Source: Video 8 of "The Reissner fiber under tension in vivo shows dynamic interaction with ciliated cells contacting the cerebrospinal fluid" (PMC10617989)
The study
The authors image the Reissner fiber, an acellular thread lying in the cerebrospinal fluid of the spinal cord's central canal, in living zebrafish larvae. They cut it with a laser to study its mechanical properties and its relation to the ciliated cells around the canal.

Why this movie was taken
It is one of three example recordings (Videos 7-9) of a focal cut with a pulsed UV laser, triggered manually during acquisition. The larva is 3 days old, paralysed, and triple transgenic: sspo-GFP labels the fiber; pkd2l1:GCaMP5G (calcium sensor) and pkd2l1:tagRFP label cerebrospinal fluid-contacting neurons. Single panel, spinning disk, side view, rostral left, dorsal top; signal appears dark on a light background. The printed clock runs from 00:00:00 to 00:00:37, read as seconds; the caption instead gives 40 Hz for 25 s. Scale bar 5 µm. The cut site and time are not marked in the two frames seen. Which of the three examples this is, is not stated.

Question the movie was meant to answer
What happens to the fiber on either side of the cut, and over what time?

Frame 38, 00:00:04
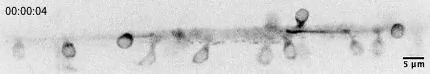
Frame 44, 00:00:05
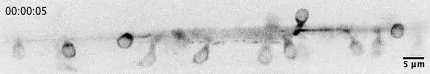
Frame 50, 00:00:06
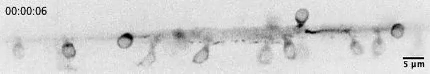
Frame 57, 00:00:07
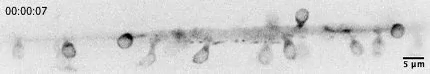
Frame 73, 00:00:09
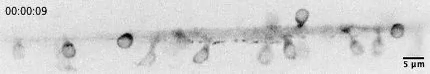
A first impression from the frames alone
The caudal end withdraws by repeated holding and slipping past successive neurons. Seen: the tip pauses and hooks at the dorsal neuron, stalls again farther caudally, lingers over a ventral neuron's apical ending, then hides for several clock seconds beside the round neuron before emerging and speeding away. A free elastic thread in viscous fluid should slow smoothly. Inference: discrete, breakable resistance along the canal, possibly cilia or apical endings. Hiding behind a labelled cell can imitate a pause, so the last hold is less certain than the first.

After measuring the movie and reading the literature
Cut spinal-canal thread withdraws in fits and starts
After a laser cut, the tail-side end of the Reissner fiber slowed to a crawl and sped up again three times in this fish and twice in another, which suggests it catches on something in the canal, but the movies do not show that the neurons it passes are what holds it.

The movie cannot show what the cut fiber catches on: cilia are unlabelled, nothing was perturbed, and the one available test of neurons as holding points came out negative. What it does show is uneven withdrawal.

The Reissner fiber is a taut thread in the spinal canal. A free elastic end dragged only by fluid should withdraw ever more slowly. In Video 8 the caudal end instead creeps at 1.9 µm/s beside a dorsal neuron, its tip hooked, then runs at 6.1; creeps at 1.2 and recovers to 3.5; then spends about five seconds passing a round neuron before leaving at 3.9. Three of three holds are followed by re-acceleration. My first test of this contained two tracking jumps. Repeated without them, and without the hidden portion, each of the first two cycles still misfits any never-accelerating curve (2.7 and 2.4 pixels, against at most 1.2-1.3 from simulated jitter), and other trackers agree. The holds are creep rather than arrest, and the third is exaggerated by occlusion.

The pattern recurs in the caudal end of Video 9, with two weaker cycles, one marginal. It is absent in the visible part of Video 8's rostral end, so the count is two of three trackable stumps, from two fish. Video 7 is too fast to test, and Video 9's rostral end could not be tracked.

Is the tip itself held? In one of three cycles, a stem marker kept pace with the tip during the hold (2.2 against 1.9 µm/s) and was overtaken during the slip (3.5 against 6.1). That favours a local catch. Against it, the stem slowed too, a second method saw no change in stem speed, though its control failed, and the later holds could not be judged.

Five slow sites in the two movies lie no closer to labelled structures than chance (p=0.45), a test with little power, and one neuron is passed without a clear hold.

Much of this is in the paper. It reports retained ends that seem to interact with cellular components, labels this hook a 'flower', shows cilia that stick to the fiber, and proposes ciliary friction. Its Figure 3D plots the changes of slope and stops near the third hold. What remains is modest: measured slow-fast cycles in two stumps, a tip-stem comparison in one cycle, and no support for neurons as the sites.

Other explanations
1. Occlusion imitating pauses. Contributes to hold 3; cannot explain holds 1-2, significant with the hidden part excluded. 10% as main cause.

2. Focus drift of a dim tip. The tip is dark and sharp in cycle 1 but diffuse after about f77, weakening the end of hold 2. 10%.

3. Coiling and uncoiling of the slack tip (the 'flower'). The hook spans a few pixels, the slip 26 px in 8 frames. Contributor; 10-15%.

4. Varying pull or flow acting on the whole stump. The stem also slows in hold 1; not excluded for holds 2 and 3. 15-20%.

5. Smooth square-root-of-time relaxation. Rejected for Video 8's caudal tip (rms 1.44 µm, residual autocorrelation 0.94; and), not for its visible rostral end.

6. Duplicated frames or tracker jumps: no duplicates; result survives removal of the jumps.

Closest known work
PMC10617989 (opened; source, and nearest). Same: this movie, retained and deformed cut ends, suggested contact with cells, sticky cilia, ciliary friction, the plotted trajectory with its changes of slope. Left as new: the measured slow-fast cycles in two stumps, the tip-against-stem comparison in one cycle, and the negative test of neuron sites.
PMC7591253 (opened by keyword): fiber needed for ventral CSF-contacting neuron calcium signals in embryos; no cut or recoil.
PMC6089837, PMC6493769 (listings only, not opened): fiber and body axis; neuron apical extensions. No listing in 8 searches (38 and their batches) mentioned stepwise recoil; titles and abstracts only.

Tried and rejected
Wrong fiber axis in the first kymograph, discarded. Stem speed by cross-correlation: unreliable, and against the reading where it gave a value: hold 1 3.3 (1.9-4.3), slip 3.3 (2.85-3.3), so no stem change, while the pre-cut control wrongly gave 1.9 (-1.9 to 4.3) and the fiber-gone windows were uninformative. An earlier version gave 1.9-2.4 in hold 1 and 2.8-3.3 in the slip. The ridge trace was guided by end points I chose; in hold 2 it gave 1.6 or 2.4 by search width. Integrated fluorescence as mass conservation: falls steadily as the fiber leaves. Video 9's rostral end: first track stuck; threshold retry also invalid, including its nominal p values. Video 8 rostral jump at f66 coincides with occlusion by a round cell and is not counted. Video 7 dark spots left on two cells for about 1 s: debris or calcium, not used. Video 9's gap at f42 with retraction only from f69: perhaps an incomplete cut, not pursued.

